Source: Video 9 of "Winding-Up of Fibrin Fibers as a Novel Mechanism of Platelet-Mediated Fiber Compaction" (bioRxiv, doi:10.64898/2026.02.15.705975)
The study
The authors examine how human platelets interact with fibrin fibers, using clots and a simplified assay in which thrombin-activated platelets spread on a flat dish surface with few fibers around them.

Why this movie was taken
To follow living platelets and fibers over time. Four rows, labelled Figure 12A, 12B, 12C and 12E; columns are fluorescence, transmitted light and merge. Green is fibrin labelled with fibrinogen-Alexa 488; gray shows the platelets, from human blood donors. Rows A-C: platelets and fibrinogen were mixed with thrombin about 10-15 min before being spun onto the dish; three different donors; A at 37°C, B and C at room temperature; A and B washed platelets, C unwashed. Row E: preformed fibers were added to already spread platelets, 37°C. Confocal imaging; rows A-C are projections of several focal planes. Scale bars 10 µm. Each row has its own clock; A-C end earlier and turn black. Row E runs 00:00:00 to 03:57:00, probably h:min:s; units of the other clocks are not stated.

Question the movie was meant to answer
How do fibrin fibers and platelets move or change over time, if at all, and how do these changes relate to each other?

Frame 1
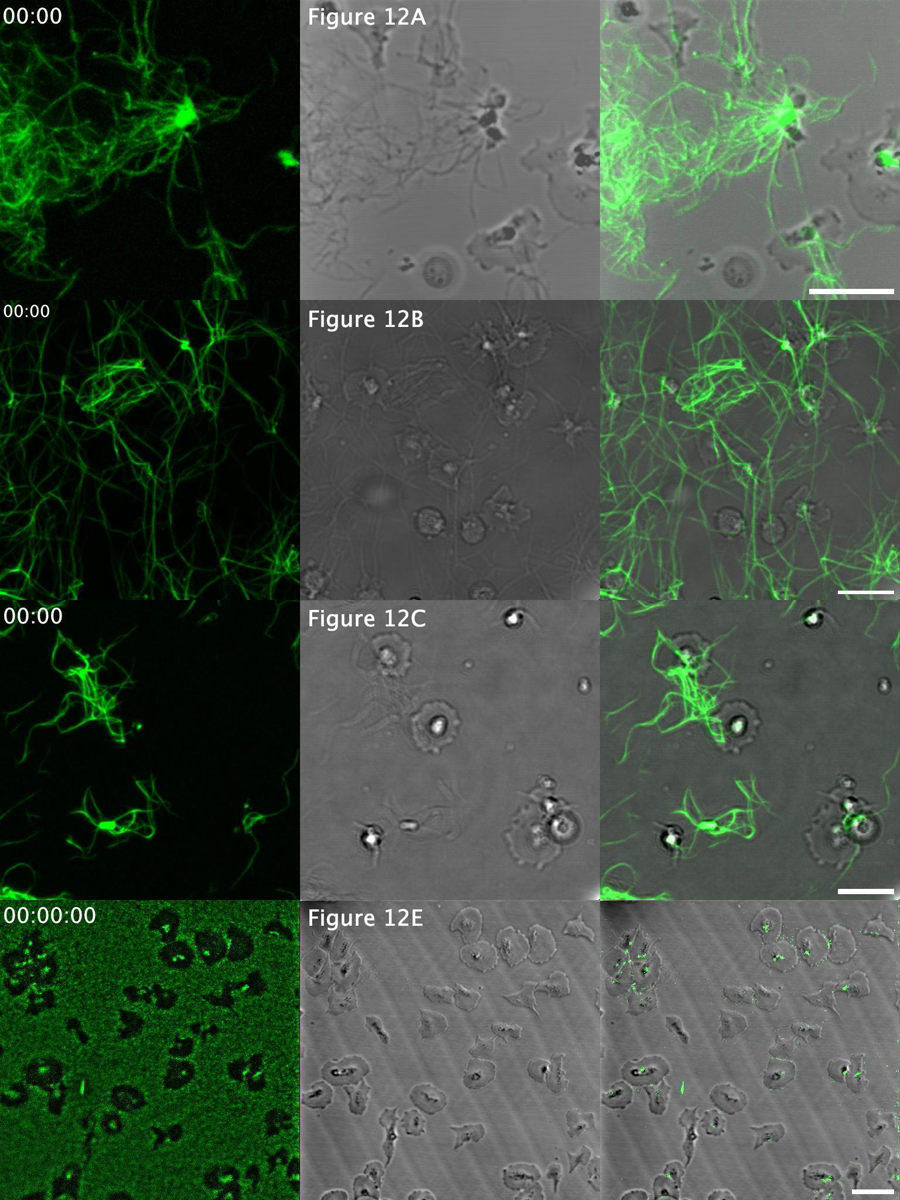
Platelets and fibrin form a mechanical system here. Thrombin cleaves fibrinogen into fibrin, which polymerises into fibers, and it also activates platelets through their PAR receptors. Activated platelets are known to spread by actin assembly, bind fibrin through integrin αIIbβ3 and pull on it with actomyosin, which is how clots retract. With sparse fibers and platelets flattened on a dish, the assay can ask whether single cells move, gather or bend fibers, and whether fiber changes track changes in cell shape.

Interaction is already under way, as expected 10-15 min or more after thrombin. In 12A, fibers converge from a loose mesh onto a compact platelet cluster, where fibrin is densest. In 12B, fibers radiate from several platelet centres, while a few rounder cells have spread little. In 12C, well-spread platelets with thin, ruffled margins surround thick central bodies, some beside curved fiber bundles and others with almost no fibrin. In 12E, most platelets are spread and carry small fibrin spots, often near their centres; they appear as dark footprints in a diffuse fibrin(ogen) signal, probably because they exclude labelled protein adsorbed to the dish or in solution.

Convergence suggests earlier pulling, but fibers could also have grown from platelet surfaces or been caught there during spinning. Only motion can separate these.

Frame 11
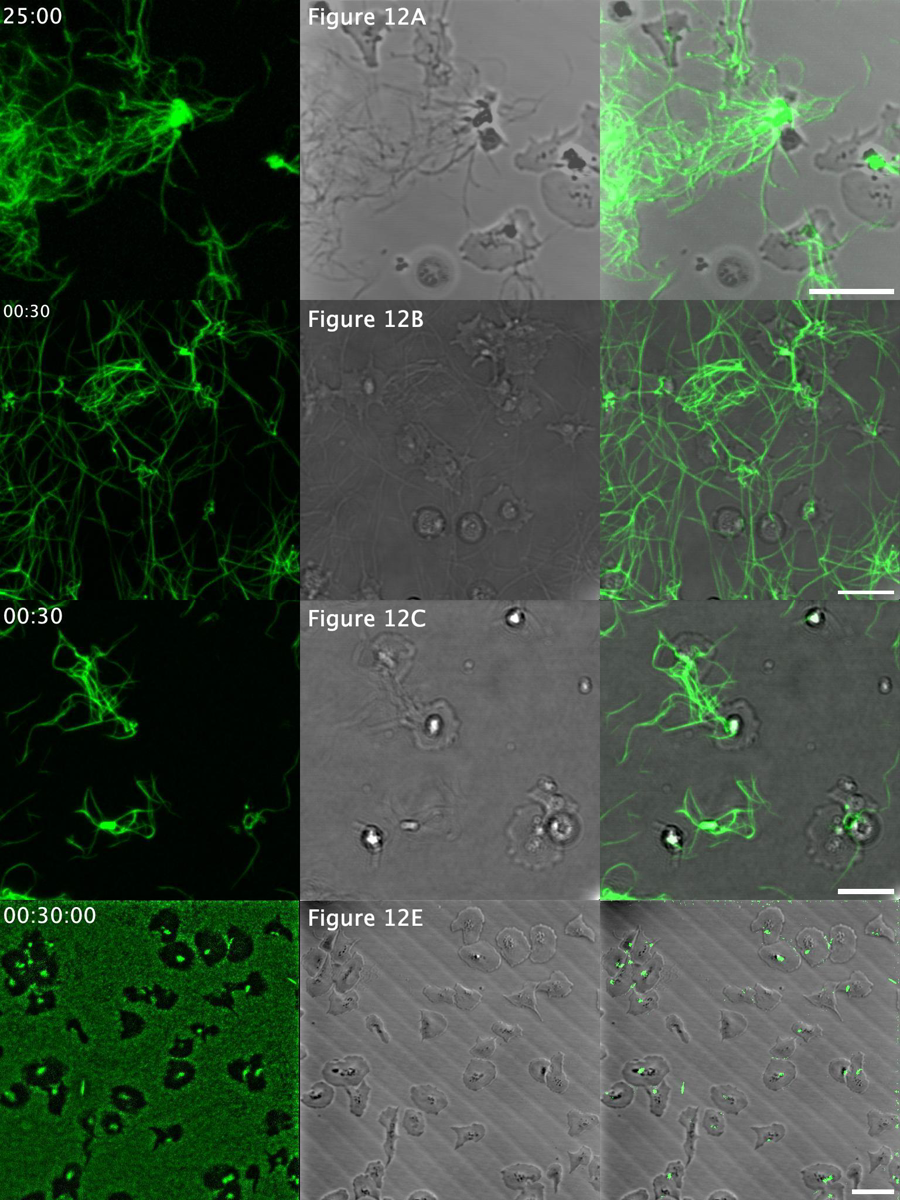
Spread platelets are actively pulling fibrin inward, which supports traction over passive trapping for at least some of these contacts. In 12C, a looped fiber end swings from one platelet's margin onto its thick central body by about 00:12, and the bundle behind it becomes straighter and narrower while the platelet itself shifts little. A neighbouring bundle with no spread platelet beneath it barely changes, arguing against general drift or spontaneous fiber collapse.

In 12B, a thick fibrin strand consolidates between adjacent platelet centres, and fibers farther down buckle and gather into a knot over another platelet. One platelet also acquires a compact fibrin focus. Probably, αIIbβ3-bound fibers are carried centrally by actin flow and myosin II; in clots, blocking αIIbβ3 prevents fibrin compaction and inhibiting myosin reduces it (PMC5668372). In 12A, platelets near the cluster broaden their lamellae, yet the large mesh mostly holds its place, perhaps because it is anchored.

In 12E, platelets hold their positions but work on their fibrin. Over one cell, separate pieces condense into a single central spot within about 15 min, and over another, two spots join by about 00:27. Some deposits also turn in place: an elongated one by about 200° counterclockwise as imaged, and another nearly a full turn clockwise. Straight pulling toward the centre would not spin a deposit, so the cells probably apply sideways force too.

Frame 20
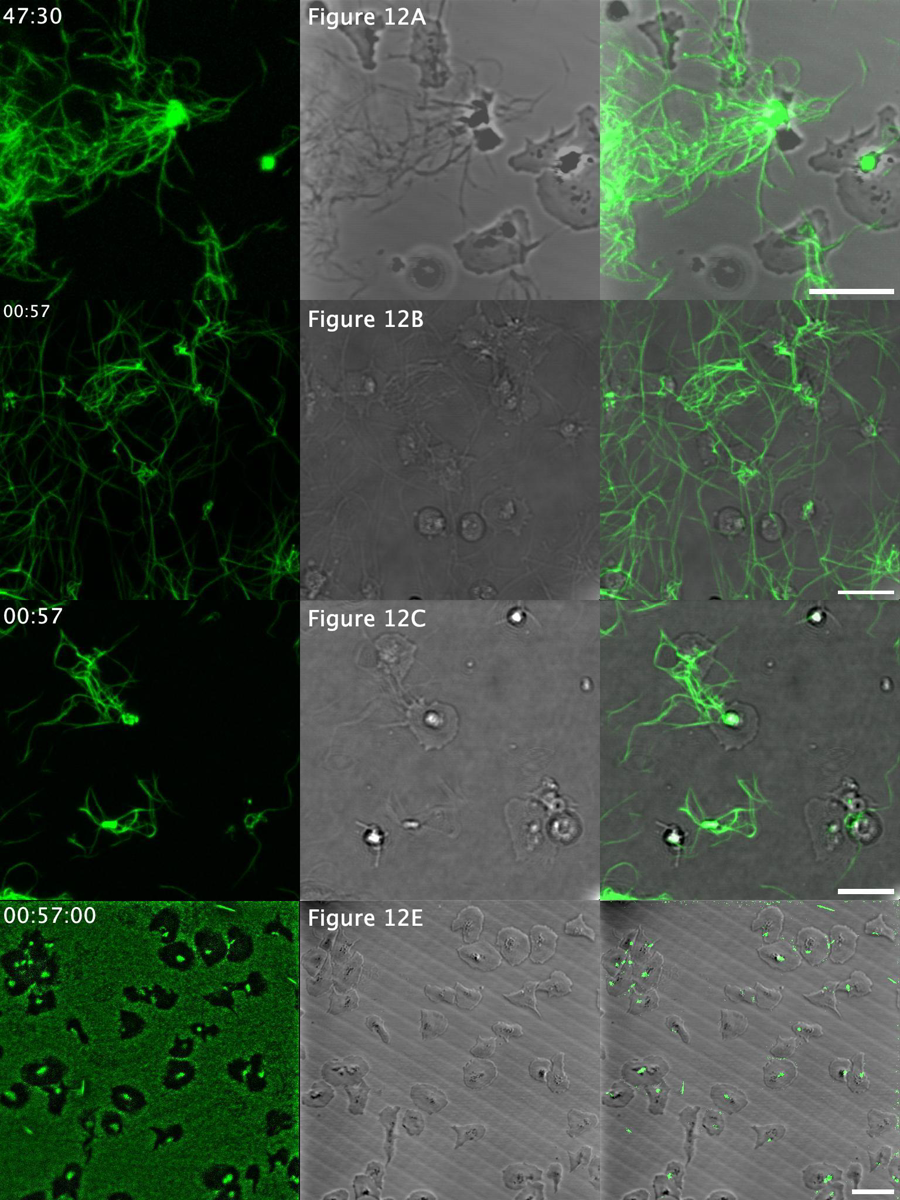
Platelets are now winding captured fibrin into compact central deposits while their margins stay spread, so inward fiber transport goes on beneath or beside an active edge. In 12A, the platelet beside the large cluster gathers a trailing fibrin patch into a dense round focus over its thick centre. Between about 30:00 and 42:30 the loose fiber ends swing clockwise around the focus, from one side to the opposite side, and shorten until they are absorbed; another attached fiber stays extended and taut. In 12C, a loose strand curls around the bundle's tip and is taken into a dense knob by about 00:39. In 12B, a straight fiber entering a knot first bends into a hook and is then coiled into it by 00:57. Coiling and sweeping suggest that fibers are wound as well as reeled in, probably by αIIbβ3-linked actin flow with a tangential component, though neither is labelled here.

The large 12A mesh stays put, suggesting that tension is balanced by anchorage. The general fading in 12B is probably bleaching rather than fibrin breakdown, because the fiber layout survives.

In 12E, the platelets stay in place and their fibrin spots keep compacting; one deposit turns roughly 50° counterclockwise during this interval.

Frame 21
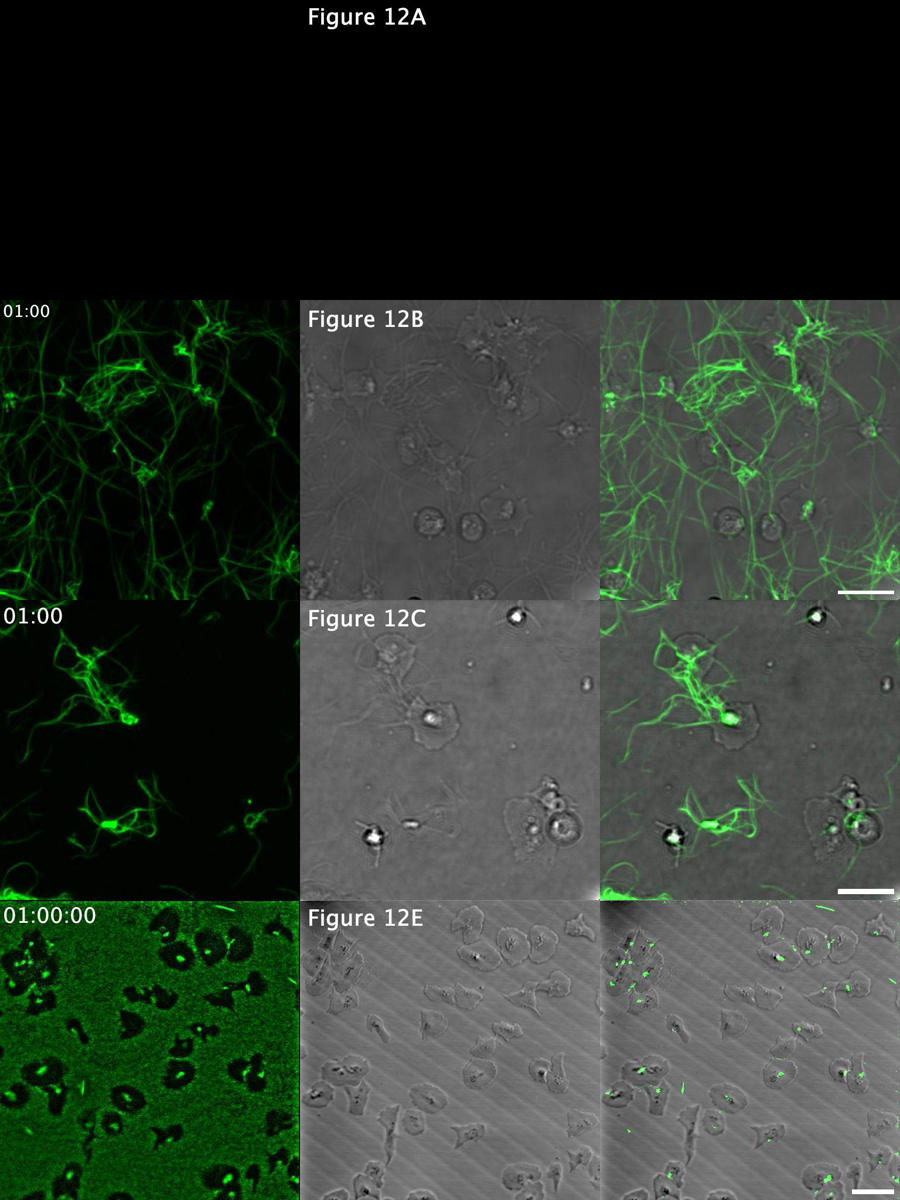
Platelets and fibrin are close to a mechanical standstill over this short interval. In 12B, the fibrin knots, the thick strand between platelet centres and the fibers radiating from them keep their layout. In 12C, the bundle stays gathered over the platelet's central body. Captured fibrin therefore neither springs back nor spreads out again, consistent with sustained tension or stable adhesion and bundling, which these frames cannot separate.

The cell edges remain more active than the fibers. The lamella of the 12C platelet holding the bundle becomes more angular, and the 12B platelet with a compact fibrin focus changes its scalloped margin slightly while its focus stays put. Probably local actin assembly and retraction continue at the edge without moving fibrin already collected at the centre. The rounder 12B cells still have not spread.

In 12E, platelets and their central fibrin hold their positions. The 12A recording has ended, so its compact deposit cannot be followed further.

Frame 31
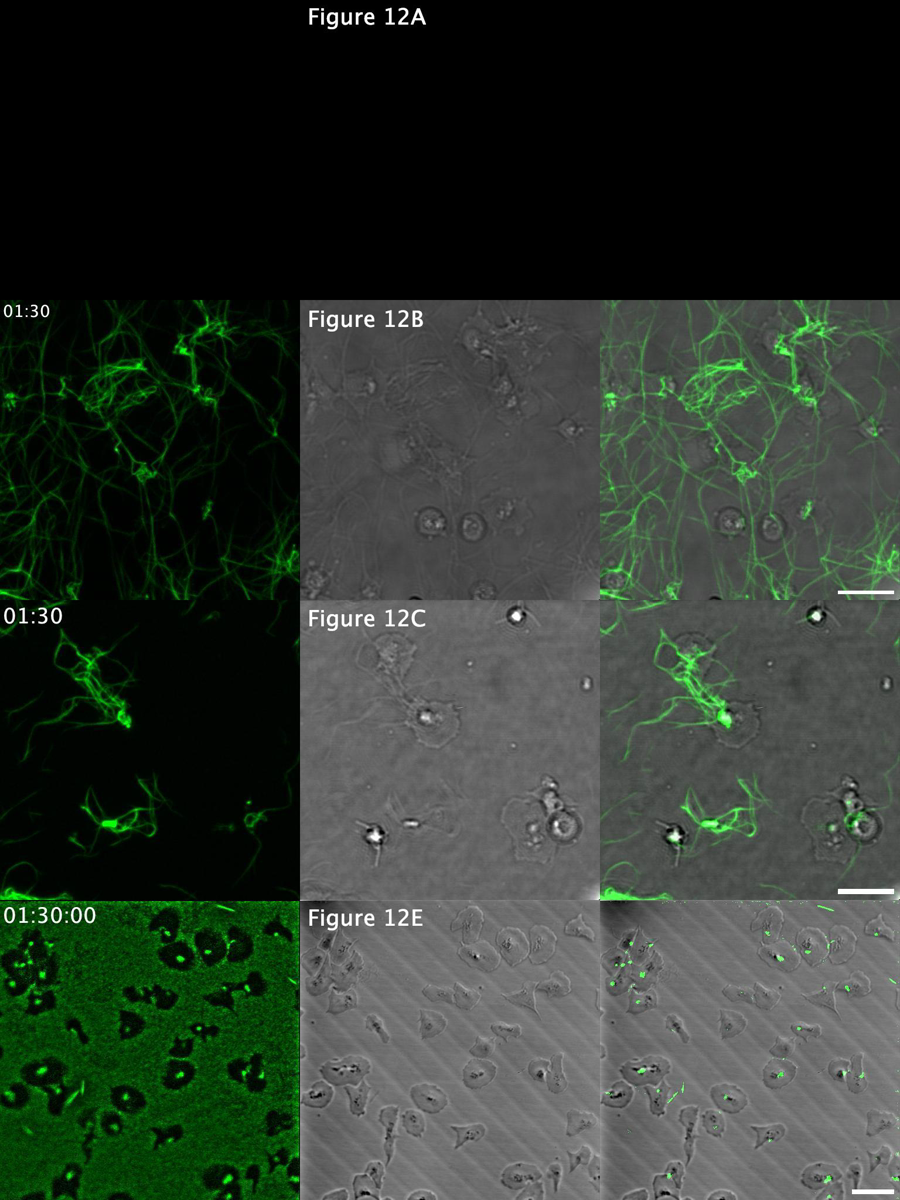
The 12C platelet and its fiber bundle are still moving each other. The fibrin tip over the platelet's thick central body draws back about 1.2 µm toward the rest of the bundle, mostly by about 01:18-01:21, and the deposit swivels clockwise by some 40-50° as it goes. The central body shifts with it, leaving the platelet lopsided, with most of its lamella on the side away from the fibers. This qualifies the earlier standstill: captured fibrin can still move together with the cell centre. Probably actomyosin contraction shortens the bundle while its far end, near a second platelet, resists; elastic recoil could contribute, but the swivel suggests that a turning force acts too.

The 12B network keeps its knots and strand, so its platelets hold collected fibrin without visibly gathering much more.

In 12E, deposits are not merely held. One platelet carries a small fibrin spot inward from beside its margin, about 1 µm over roughly half an hour, while its footprint stays put. Another platelet's deposit turns about 110° counterclockwise. An extra fiber lands beside a spread platelet's margin at about 01:03 and then lies straight, probably having settled from solution. Spread cells can therefore still move small pieces of fibrin; whether this longer fiber will be captured is open.

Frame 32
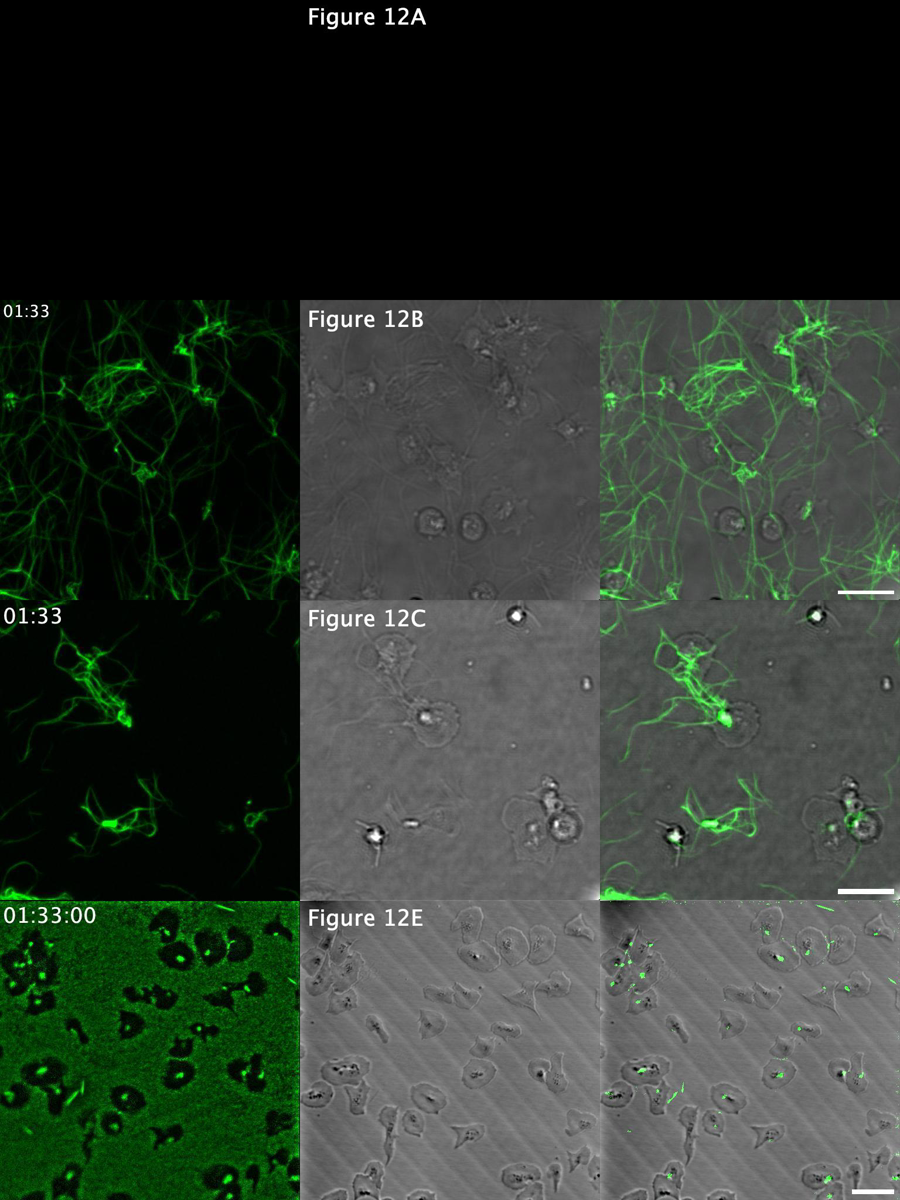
The platelet holding the 12C bundle reshapes its edge without moving the fibrin it has already collected. Its angular lamella, which had a small spike on the side away from the fibers, becomes rounder and more evenly scalloped, while the fibrin tip stays over the off-centre central body and the bundle keeps its length. The drawing back of the tip described earlier has therefore paused, at least over this short step. Probably actin protrusion and retraction remodel the margin within minutes, whereas the fibrin and central body sit in a slower balance between contraction and anchorage.

The fibrin knots and strand in 12B hold their layout. The sharper platelet outlines there may reflect a focus change, so they are weak evidence of new spreading.

In 12E, the fiber that landed beside the spread platelet at about 01:03 remains extended at its margin, with no visible capture half an hour later. Contact or proximity alone has not produced rapid gathering, perhaps because the fiber is stuck to the dish.

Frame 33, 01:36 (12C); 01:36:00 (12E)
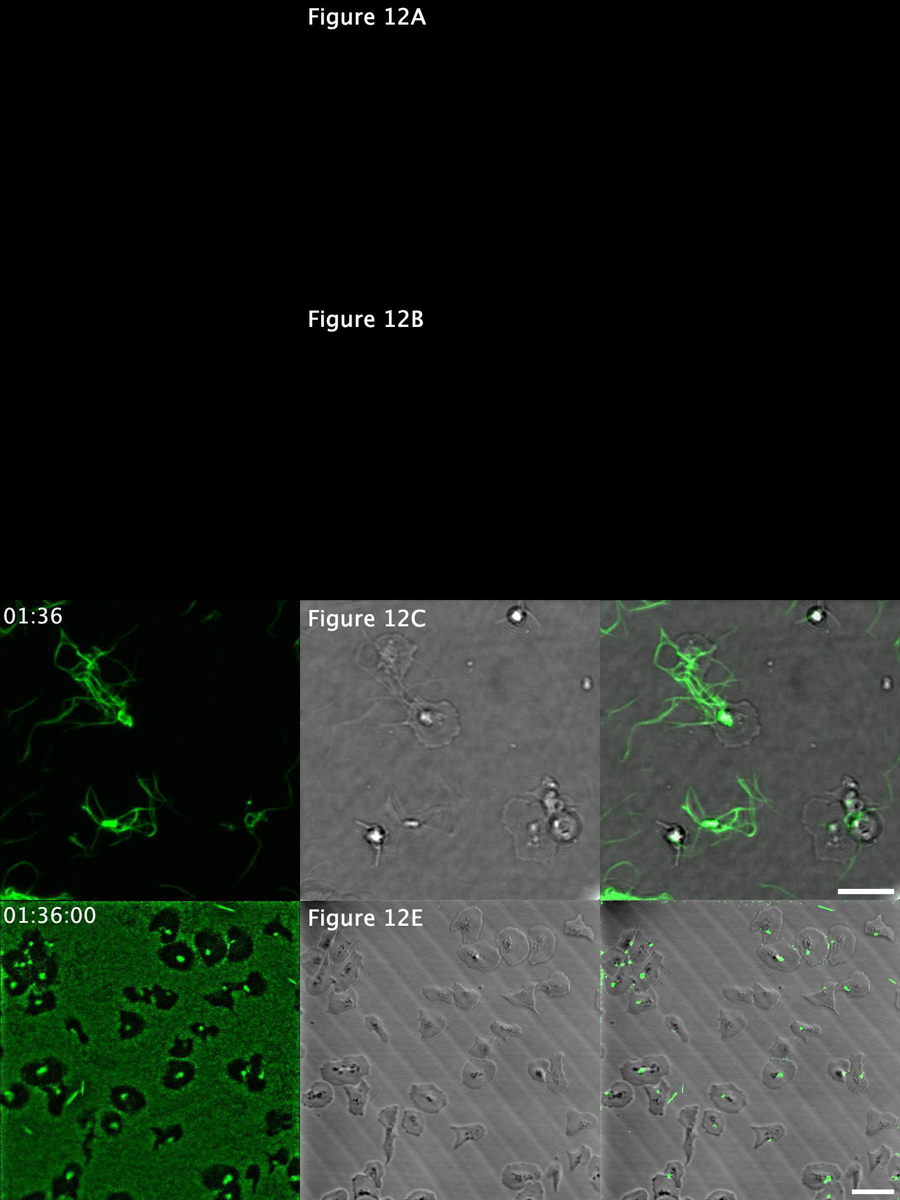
The platelet holding the 12C bundle keeps remodelling its edge without shifting its fibrin load. Its evenly scalloped lamella breaks into a few coarser lobes, while the dense fibrin tip stays over the off-centre body and the bundle keeps its length. This second short step with a moving edge and still fibrin supports the idea that marginal actin turns over within minutes, probably largely uncoupled from the fibers already gathered at the centre.

The 12E platelets and their central fibrin deposits hold position, and the extended fibers near one cell's margin are still not captured. These fibers may not be firmly bound to the platelet.

The 12B recording has ended. Up to its last frame, its platelets kept their fibrin knots and strand, without visible release or dissolution, and the rounder cells never spread. Whether that network would later have tightened or relaxed cannot be known.

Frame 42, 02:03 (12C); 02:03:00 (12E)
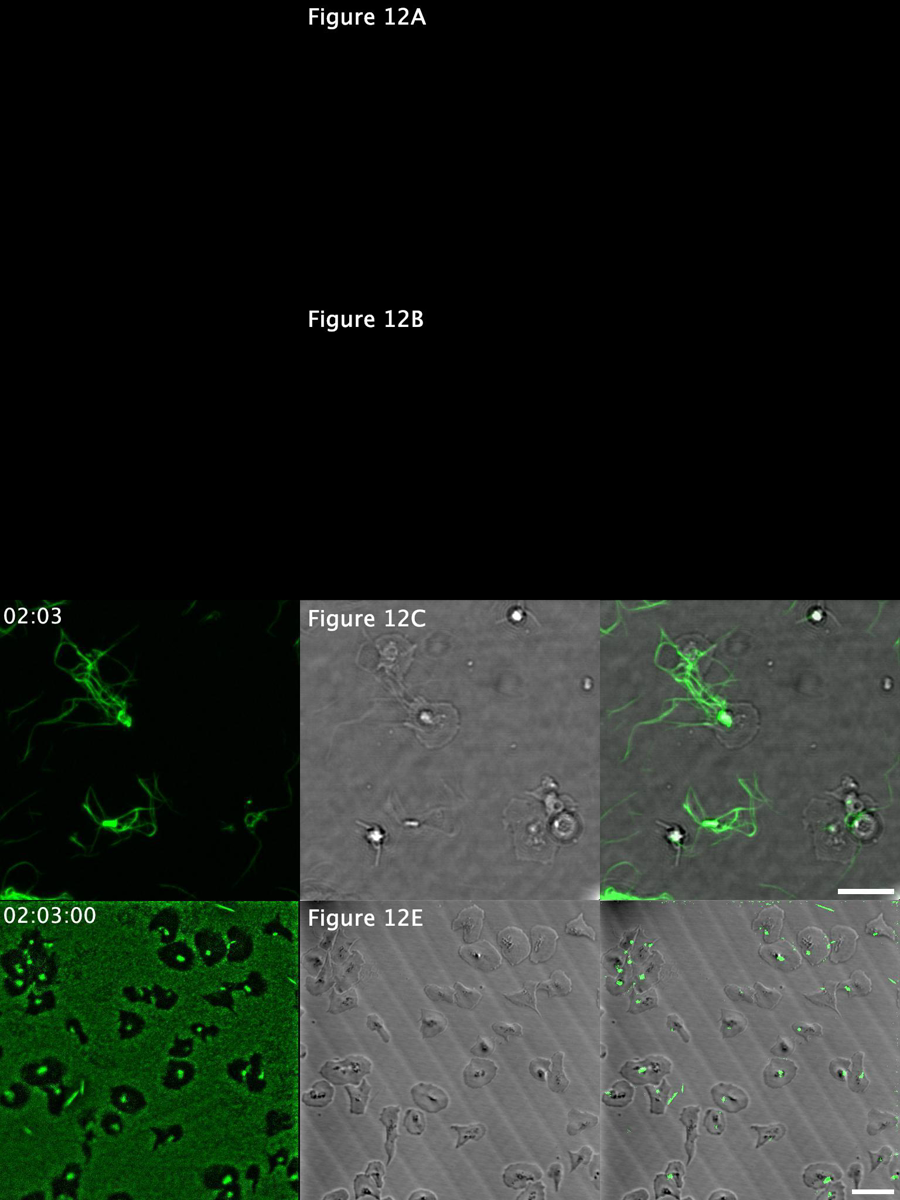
The 12E platelets keep working on their fibrin while the 12C platelet mainly holds it. One elongated 12E deposit turns counterclockwise by about half a turn in this half hour, and a deposit in another platelet keeps turning the same way. Within a cluster of platelets, two neighbouring spots join into one near 02:00. The spot that had been moving in from beside one cell's margin is now parked near the centre and stays there. The cells themselves stay spread in place, so the fibrin moves relative to its platelet. Probably actin and myosin in the central region drive this, since fibers stuck to the dish keep their angle.

In 12C, the coarse lobes of the bundle-holding platelet's lamella smooth into a rounder outline, yet the dense fibrin tip and off-centre body stay put and the bundle keeps its length and angle. The edge alternates between lobed and smooth without a matching fiber movement, which suggests weak coupling between margin and centre. A bundle anchored at its far end may be unable to turn, whereas the compact 12E deposits are free to.

The extended fiber beside one 12E platelet remains uncaptured after about an hour, so proximity alone is not enough.

